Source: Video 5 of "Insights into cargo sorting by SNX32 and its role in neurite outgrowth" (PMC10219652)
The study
The authors examine SNX32, a sorting nexin of the SNX-BAR family, its binding partners and the membrane cargoes it helps to move inside cells. SNX32 expression is higher in brain than in other human tissues, so they also test it in neuronal and glial cell lines. SNX6 is its closest homolog.

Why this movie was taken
It is the live version of a neurite outgrowth assay, made to avoid artifacts of fixation. Neuro2a mouse neuroblastoma cells were transfected with siRNA pools; 24 h later the medium was changed to 1% serum with 10 µmol/l retinoic acid to induce neurites. Three panels, left to right: SCR (scrambled control), siSNX32, siSNX6. Transmitted light (called DIC in the text, phase contrast in the methods), ×4 objective, no fluorescent marker. Stated capture is every 1 min for 48 h; the file has fewer distinct frames than that. The printed clock, apparently hours:minutes, runs from 00:00 to 47:46. Scale bar 100 µm, drawn only in the right panel.

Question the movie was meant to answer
How do cell shape, neurites and cell number change over time in each condition, and do the conditions differ?

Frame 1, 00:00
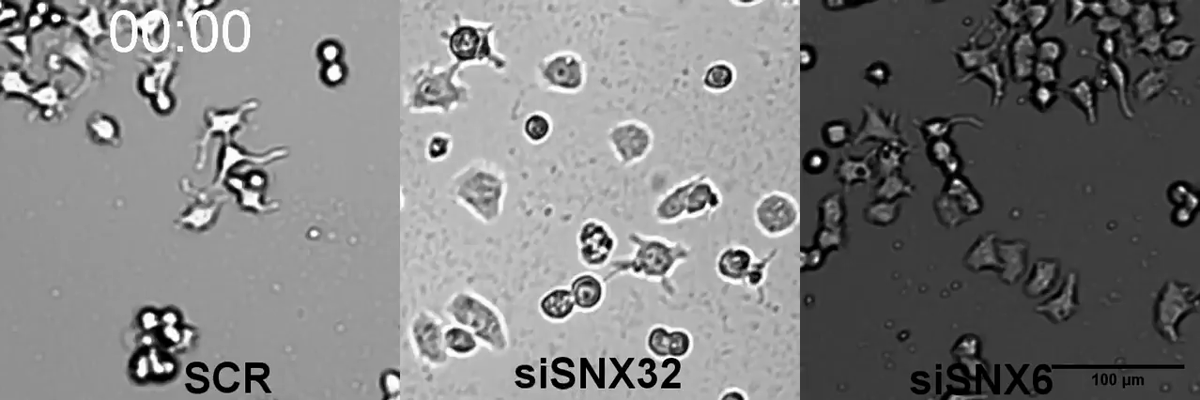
Neuro2a cells are neuroblastoma cells that normally keep dividing. Low serum and retinoic acid push them toward a neuron-like state: retinoic acid receptors change transcription, proliferation slows, and microtubules and actin push out neurites. A growing neurite needs new plasma membrane, plus adhesion and growth factor receptors delivered to its tip, so it depends on endosomal sorting. SNX-BAR proteins bind phosphoinositides and curved membrane and help form the tubules that carry cargo from endosomes to the Golgi or cell surface. The experiment asks whether cells depleted of SNX32, or of its homolog SNX6, can still make this change. The images show only cell shape, so the knockdown itself is not visible.

At the start, the populations are mixed and not equivalent. Several control cells already carry tapering processes about as long as a cell body or longer, beside rounded clumps. The siSNX32 cells are sparser, mostly round or broadly spread, with nucleoli visible in the flat ones; a few have short processes. The siSNX6 cells are more crowded, mostly polygonal, with occasional processes. Round cells may be dividing, poorly attached or dying. Since siRNA acted for a day beforehand, these differences could be early effects or uneven plating, so each condition is best judged against its own start.

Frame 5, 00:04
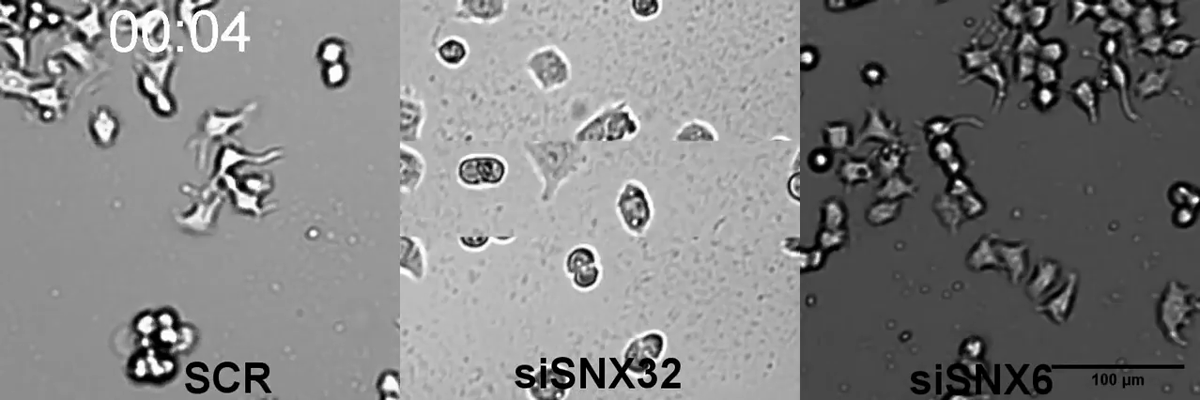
Over these four minutes the control and siSNX6 cells make only small shape adjustments, as expected when actin is remodelling the cell edge but the slower, transcription-dependent response to retinoic acid has barely begun. Control cells keep their existing processes while their bodies and tips shift slightly. A thin, pale fringe now shows around the rounded control clump, probably lamellae starting to spread. The siSNX6 cells keep their polygonal shapes and the few processes they had, with slight changes in outline.

The siSNX32 cells have not moved or been lost on this scale: the field itself was displaced. Above the join, the starting cells reappear with the same shapes and spacing, all offset together by about 60 µm sideways and 55 µm vertically if the scale bar applies. A dumbbell-shaped pair reappears below the join where that offset predicts. Only a middle band, cut along straight lines, shows cells that do not belong there. Real shape changes in the matched cells are small, and the dumbbell pair could be recently divided or just touching. With the offset allowed for, the first frame can still serve as a cell-by-cell baseline outside that band and the cropped edges.

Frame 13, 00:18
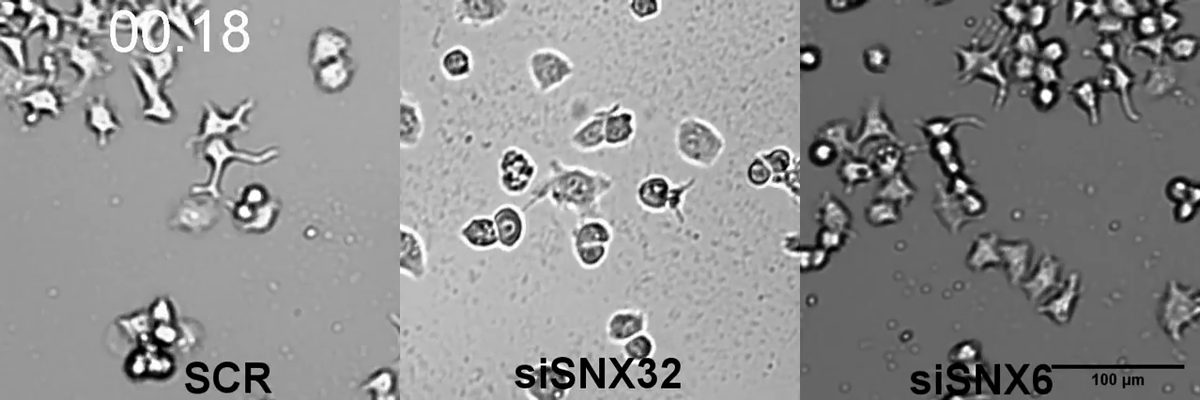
Within these 14 minutes the cells remodel adhesion and their actin edge, probably too early for much retinoic acid-driven gene expression. In the control, the round pair apart from the cluster enlarges and flattens, consistent with two daughters re-spreading after division, though its division was not seen. In the nearby branched cell, the lower process becomes clearer as its pale neighbour flattens and draws away, so part of this may be exposure or stretching rather than neurite growth. Its sideward process barely changes.

The siSNX32 field is intact from 00:10, and most of its starting cells can be recognised at the same common offset, so they can be followed from the beginning. One flat cell keeps the several processes it had at 00:00, including a long tapered one, so neurite-like extensions were present when induction began. Two pairs show clearer clefts and reorient, from recent division or simple contact. Most siSNX6 cells hold their shape. No condition has yet diverged in response to induction.

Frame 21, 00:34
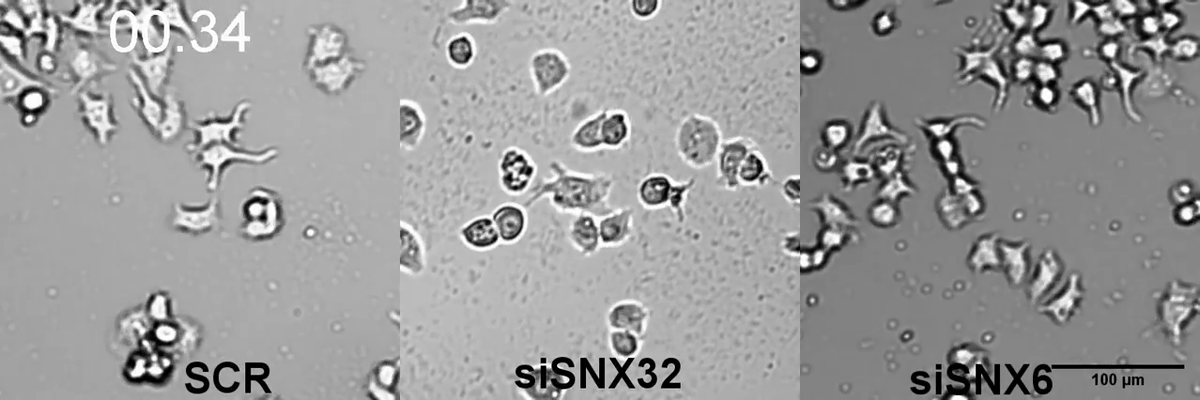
Cells in all three conditions are still remodelling adhesions and cortical actin; none shows a sustained neurite response. In the control branched cell, the lower process loses its foot-like contact with the pale neighbour and shortens, while the neighbour contracts into an angular shape. This supports stretching, rather than growth, for its earlier appearance. The sideward process persists. The isolated control pair flattens further, with irregular, probably lamellar, margins. A round cell newly seen among the leftmost cells could be entering mitosis, detaching or arriving.

In siSNX32, the cleft pair below the long-process cell resolves into two flatter, separate cells, strengthening the case for daughters re-spreading after division. A nearby pair moves steadily inward and spreads beside a large flat cell while its neighbours stay put, so depleted cells can still attach and probably migrate. In siSNX6, one cell in the row narrows and separates from its neighbour, probably by contracting and releasing adhesions.

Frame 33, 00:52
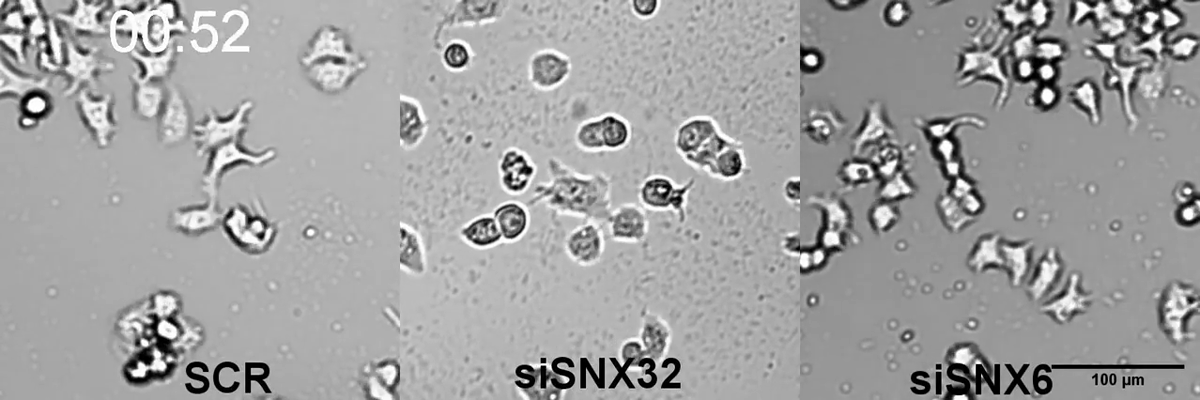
Cells in all three conditions are still moving, touching and re-spreading through fast turnover of actin and adhesions, with no sustained neurite response yet. In the control, the lower process of the branched cell regains contact with its pale neighbour, so its earlier shortening was reversible. The neighbouring round, vacuole-like cell elongates and shifts toward them, mostly after 00:42.

In siSNX32, the inward-moving pair closes up against the large flat cell by about 00:48, forming a compact group. The presumed daughters keep separating but become rounder, and the lowest pair swivels and shifts together, so depleted cells remain motile. The long-process cell now has a ragged edge and its tapered extension is less distinct, possibly from retraction.

In siSNX6, the end cell of the row pushes out short, spiky protrusions from its free side, probably filopodia or an early process. The flat cell at the far edge withdraws its pointed corners and becomes more compact, while a round cell beside the left cluster flattens.

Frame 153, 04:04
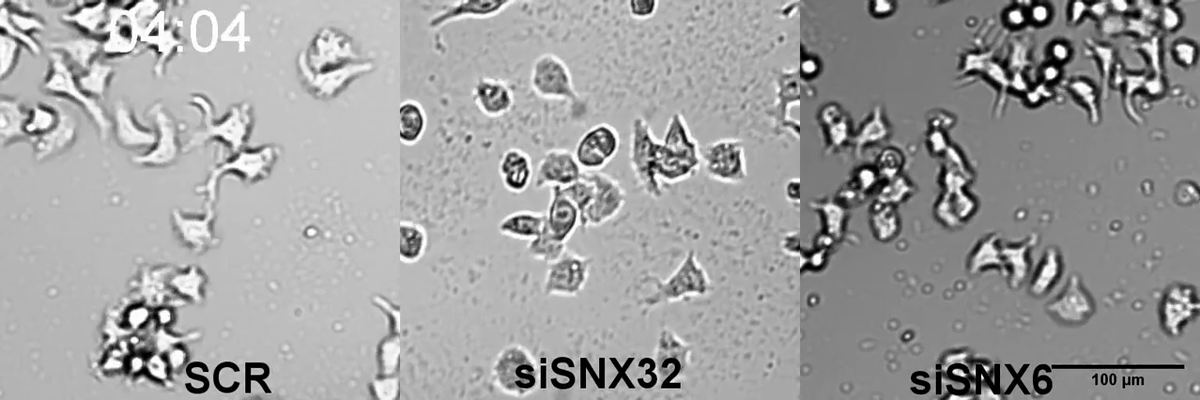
Over these three hours cells in all three conditions migrate, spread and rearrange contacts, and some in the control and siSNX32 divide, so none commits to a stable neurite. In the control, a sphere among the leftmost cells becomes two spreading cells by 01:30, and another splits by 01:40. The vacuole-like cell crawls past the pale neighbour, reaches the clump by 01:54 and resolves into round bodies by 02:34, so it was probably more than one cell. Above, one cell draws out into a long spindle, perhaps a migratory tail or an early neurite, while the branched cell's lower process is lost and regained, as expected of adhesion-dependent stretching.

In siSNX32, the long-process cell gives way to a smooth sphere by 02:10, which becomes two cells at 02:58 that flatten by 03:12. This is most likely its own division, so mitosis would explain the lost extension. The compact group spreads into pointed cells, the lowest pair separates and one partner becomes triangular, and the uppermost flat cell grows a short tail. Depleted cells can therefore divide and polarize.

In siSNX6, the row's end cell replaces its spikes with a broad, fan-like edge, so those were probably transient protrusions. The chain's hooked process retracts, while the upper cluster keeps its slender processes.

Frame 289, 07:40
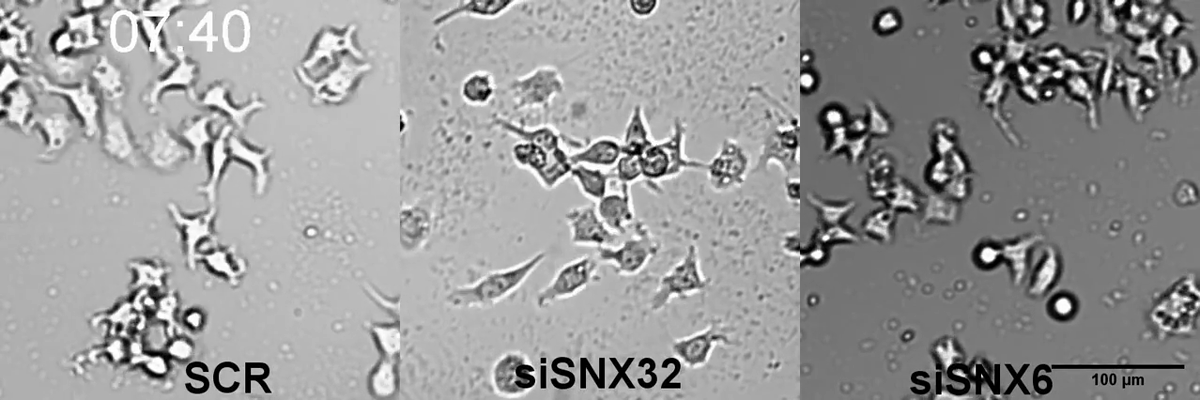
Cells in all three conditions still behave like cycling, motile neuroblastoma cells, with neurite-like shapes starting to appear. In the control, the branched cell's upper neighbour rounds by 06:00 and is a doublet at 06:28. The branched cell then draws in its processes, is a sphere at 06:28 and has split by 06:58. By 07:40 the four daughters are elongated with new processes. Each division takes roughly an hour or less, and the earlier processes clearly did not mark exit from the cell cycle.

In siSNX32, the large oval cell joins its neighbours and flattens, and the scattered groups merge into a chain, probably through motility and cell-cell adhesion. A chain cell rounds by 06:42 and becomes two cells by 07:26. Another grows a slender process that persists from about 06:48, and a thin link to the outlying cell on the chain's far side also lasts. The spindle cell below broadens, then tapers again, so its polarity is reversible. Depletion has abolished neither division nor extension.

In siSNX6, a sphere beside the left cluster splits by 06:14 and its daughters flatten. The fan-edged cell rounds by 06:58 and another row cell by 07:26, with no daughters yet. The flat cell at the far edge fills with dark, vacuole-like inclusions from about 05:16, perhaps swollen endosomes or engulfed material.

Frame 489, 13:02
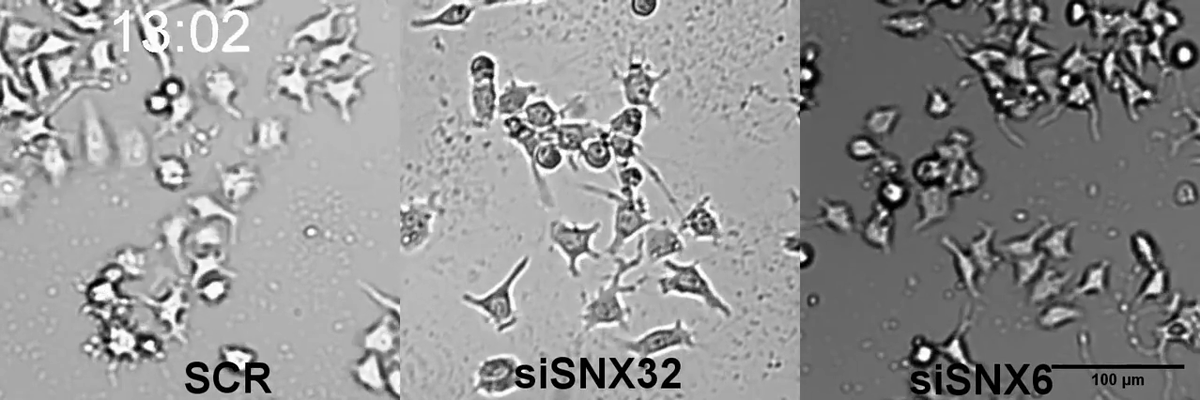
Proliferation still dominates in all three conditions, so retinoic acid has not yet stopped the cycle, although longer processes are appearing. In the control, the isolated pair spreads into two angular cells by 09:26; one rounds by 10:34, the other follows, and four cells have spread by 12:18. The two cells above the clump also round by 11:12, split by 11:36 and 11:54, and re-spread.

In siSNX6, the four cells of the row round and split in turn between 08:00 and about 11:00, taking the row to about eight, so the earlier rounding was mitotic. Some cells nearby now carry long, thin processes.

In siSNX32, a large smooth sphere in the chain at 11:12 is two smaller round cells by 11:36. The outlying cell also divides: it rounds by 10:34, is a doublet by 10:52 and two cells by 11:12. The link stays attached throughout and roughly doubles in length as the daughters move away. Since it outlasts mitotic rounding, it is probably a chain cell's process or a retraction fibre, with towing adding to its length. Another slender process appears around 11:12–12:10 and remains, while cells below become multipolar. SNX32 depletion thus shows no obvious early block to division or extension.

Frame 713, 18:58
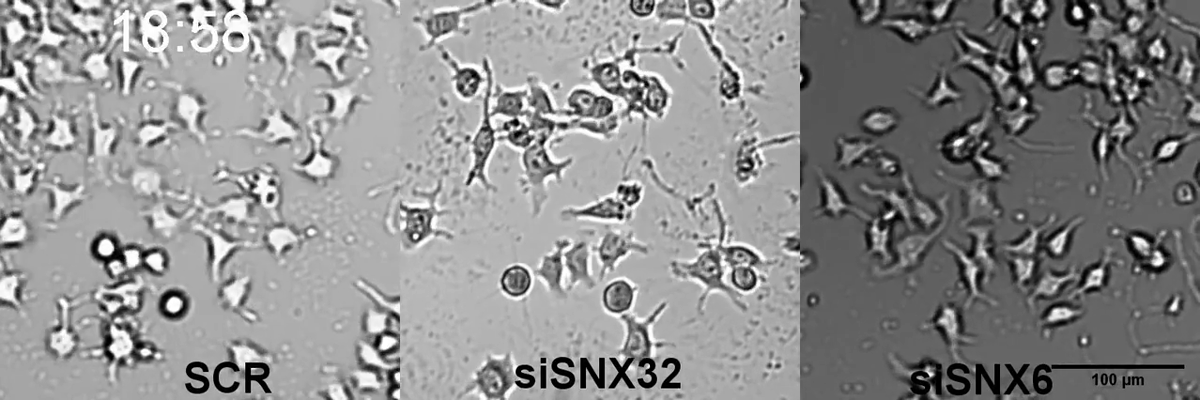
Division and process extension still run side by side in all three conditions, so the population has not left the cell cycle. In siSNX32, the cell with the slender sideward process rounds around 16:28 and by 17:02 is two cells that spread apart as the process disappears. This fits division of a process-bearing cell. Below, a sphere present from 17:46 gives way to two adjacent flat cells by 18:58, and two process-bearing neighbours round up.

The outlying daughters crawl away by 14:38, but their former link stays put, ending in a branched tip. It is therefore either a chain cell's neurite with an adherent growth cone or a tail left behind. It then slackens, kinks and nearly loses its connection to the group, so it survives by adhesion without lengthening.

Control cells fill more open space, their long links at 15:02 are mostly transient, and spheres become doublets at 16:34 and 17:22. One control cell carries several dark, vacuole-like inclusions for hours yet stays spread and motile, so it is not obviously dying. In siSNX6, a sphere below the upper cluster becomes two cells by 16:34, and a long thin process from that cluster persists from about 16:10. Neither knockdown abolishes extension.

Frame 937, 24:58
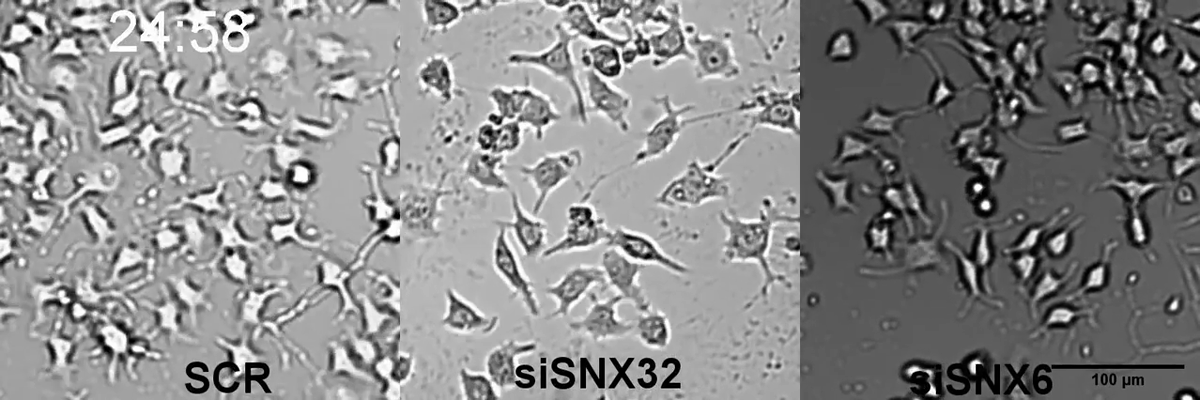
Mitosis and neurite-like extension still coexist at about 25 h, so retinoic acid has not yet produced uniform exit from the cell cycle. In siSNX6, a pale flat cell at the centre rounds by about 24:00 and becomes two touching spheres by 24:58, strong evidence of division. The long process from the upper cluster appears to persist.

In siSNX32, the two rounded process-bearing cells each give way to two flat cells by 19:46, one through a clear doublet at 19:22, and a sphere near the top pairs at 23:22. The crowded group disperses into spindle and multipolar cells. The adherent former link is gone by 20:58, with cells now along its path, so it was not a lasting neurite. One cell becomes bipolar by 24:00, held between its neighbours by thin threads that may be neurites or stretched tethers. The dark, lobed body it contacts is carried on a motile cell and is probably a dead or dying cell.

Control cells fill more space and keep dividing. The cell with vacuole-like inclusions rounds by 20:34 and splits by 21:22, so those inclusions were compatible with division, and two more spheres become doublets at 23:22. From about 22:10, a thick, beaded, branching process several cell bodies long develops, probably a neurite, though cells moving along it may contribute.

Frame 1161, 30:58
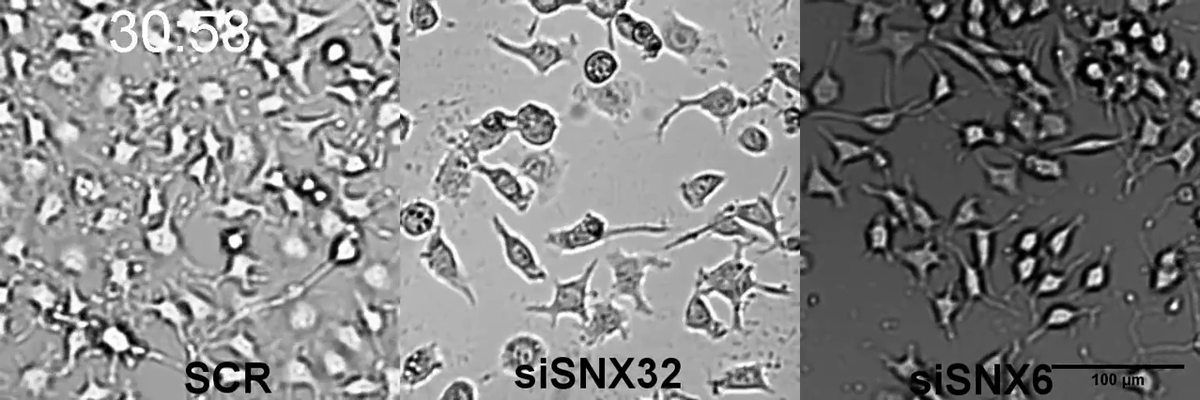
Extension and division continue in all three conditions, but in siSNX32 some cells now stay round for longer than mitosis should take. Others divide normally: a multipolar siSNX32 cell rounds by 25:46, cleaves by 26:10 and re-spreads as two cells by 26:34, and a cell full of bright vacuoles rounds about 28:10 and is two cells by 28:58. One cell near the top shows a large internal ring from about 25:22, probably a vacuole or an engulfed cell. It stretches into a spindle, rounds again about 27:22 and stays round and granular to 30:58. Another, at the side, rounds by 28:34, becomes lobed at about 30:10, then shows dark vacuole-like bodies. Stress, failed division or early death is possible, though two cells cannot establish a knockdown effect. Extension persists: one cell is multipolar at 28:58 and has a single long process by 30:58, while the earlier bipolar cell's threads are gone by 27:46, as expected of tethers.

In siSNX6, the lower group of tapered cells barely moves or changes in number, so these may be settling, while cells above draw out long spindles and one divides by 26:34. In control, spheres and fresh doublets mark continued division. The thick process persists, but the spindle cell on it rounds by 30:58, so its stability is uncertain.

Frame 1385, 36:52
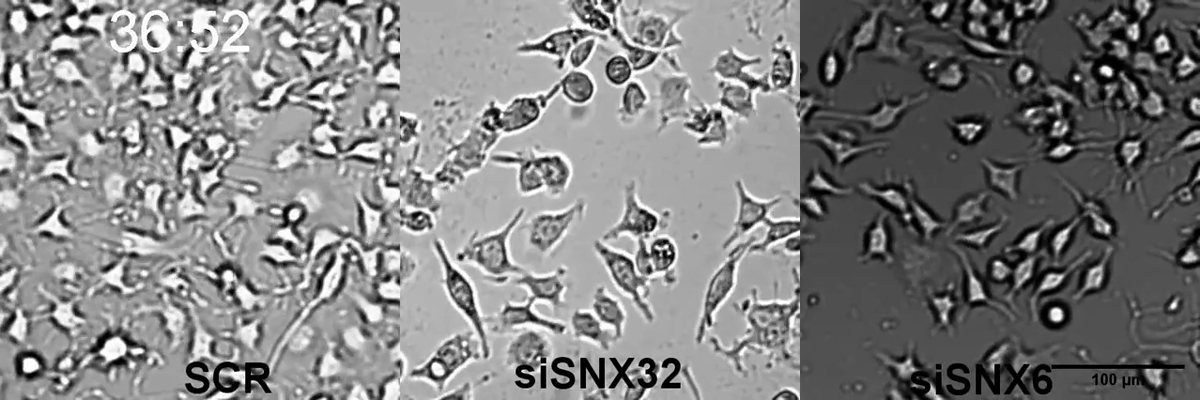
The three populations still divide and remodel processes at nearly 37 h, with no general commitment to neurites. In siSNX32, two neighbouring spheres at 36:04 are doublets by 36:28 and four flat cells by 36:52, and the sphere beside the left cluster becomes two lobes by 32:58 and then flatter cells. The vacuolated sphere near the top stays round until about 35:20, then gives two touching spheres of similar size by 35:30. Delayed division now competes with my stress or early death reading, though release of an engulfed cell is possible. A control sphere also stays round for about four hours, to 34:28, before becoming lobed at 34:52, so prolonged rounding is not specific to depletion.

The siSNX32 cell with the long process switches its side between 30:58 and 31:22, so it was not a fixed neurite; a spindle cell lower down stays polarized throughout. In siSNX6, a sphere at the edge of the lower group becomes a doublet at 34:52, weakening my idea that this group was settling. The control's thick process fades by about 33 h, but its rounded cell re-elongates by 32:34, and probably the same cell carries a long process again at 36:52.

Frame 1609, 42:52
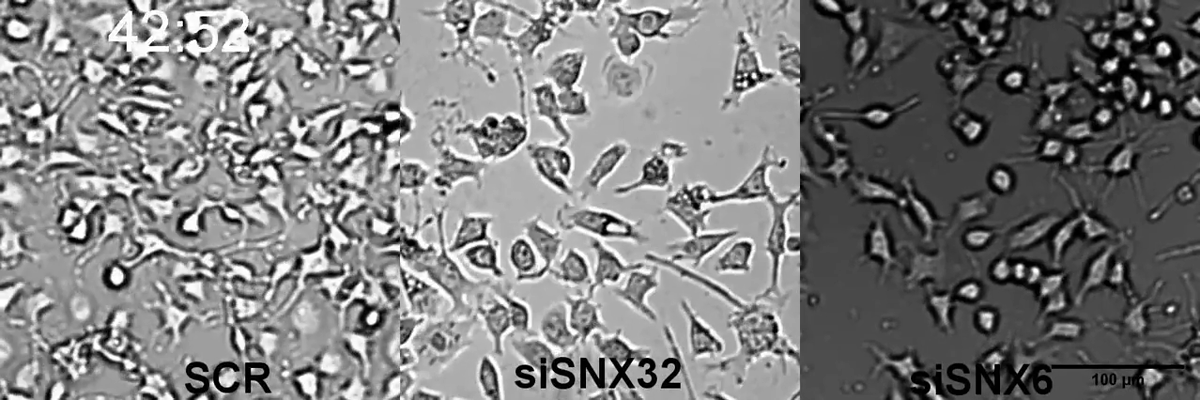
Proliferation still competes with process extension at nearly 43 h, most clearly in siSNX6. There, two cells below the lower group divide in turn: the first is a doublet by 37:16, and the second rounds by 38:52, is a doublet by 40:04 and two separate elongated cells by 40:52. Another cell rounds and pairs near the left edge by 42:28, and a fresh crop of spheres appears by 42:52, probably mostly mitotic. Yet a cell above keeps long, thin processes throughout, so this panel holds both cycling and neurite-bearing cells.

In siSNX32, the top spheres give way to flat cells by about 38:04, and spheres lower down pair at 38:52 and then spread, so division continues and cell number rises. A cell carrying bright vacuoles, round at 36:52–37:16, re-spreads and stays a spindle from about 38:52, so vacuolation and rounding together do not mean imminent death. A lobed, granular body barely moves and is probably dying. From 40:52 a straight process several cell bodies long runs to the large spread group, a neurite or a stretched tail.

The control's long process is lost soon after 41:40, while its persistent bright clump breaks into granular lobes from 40:52, consistent with death.

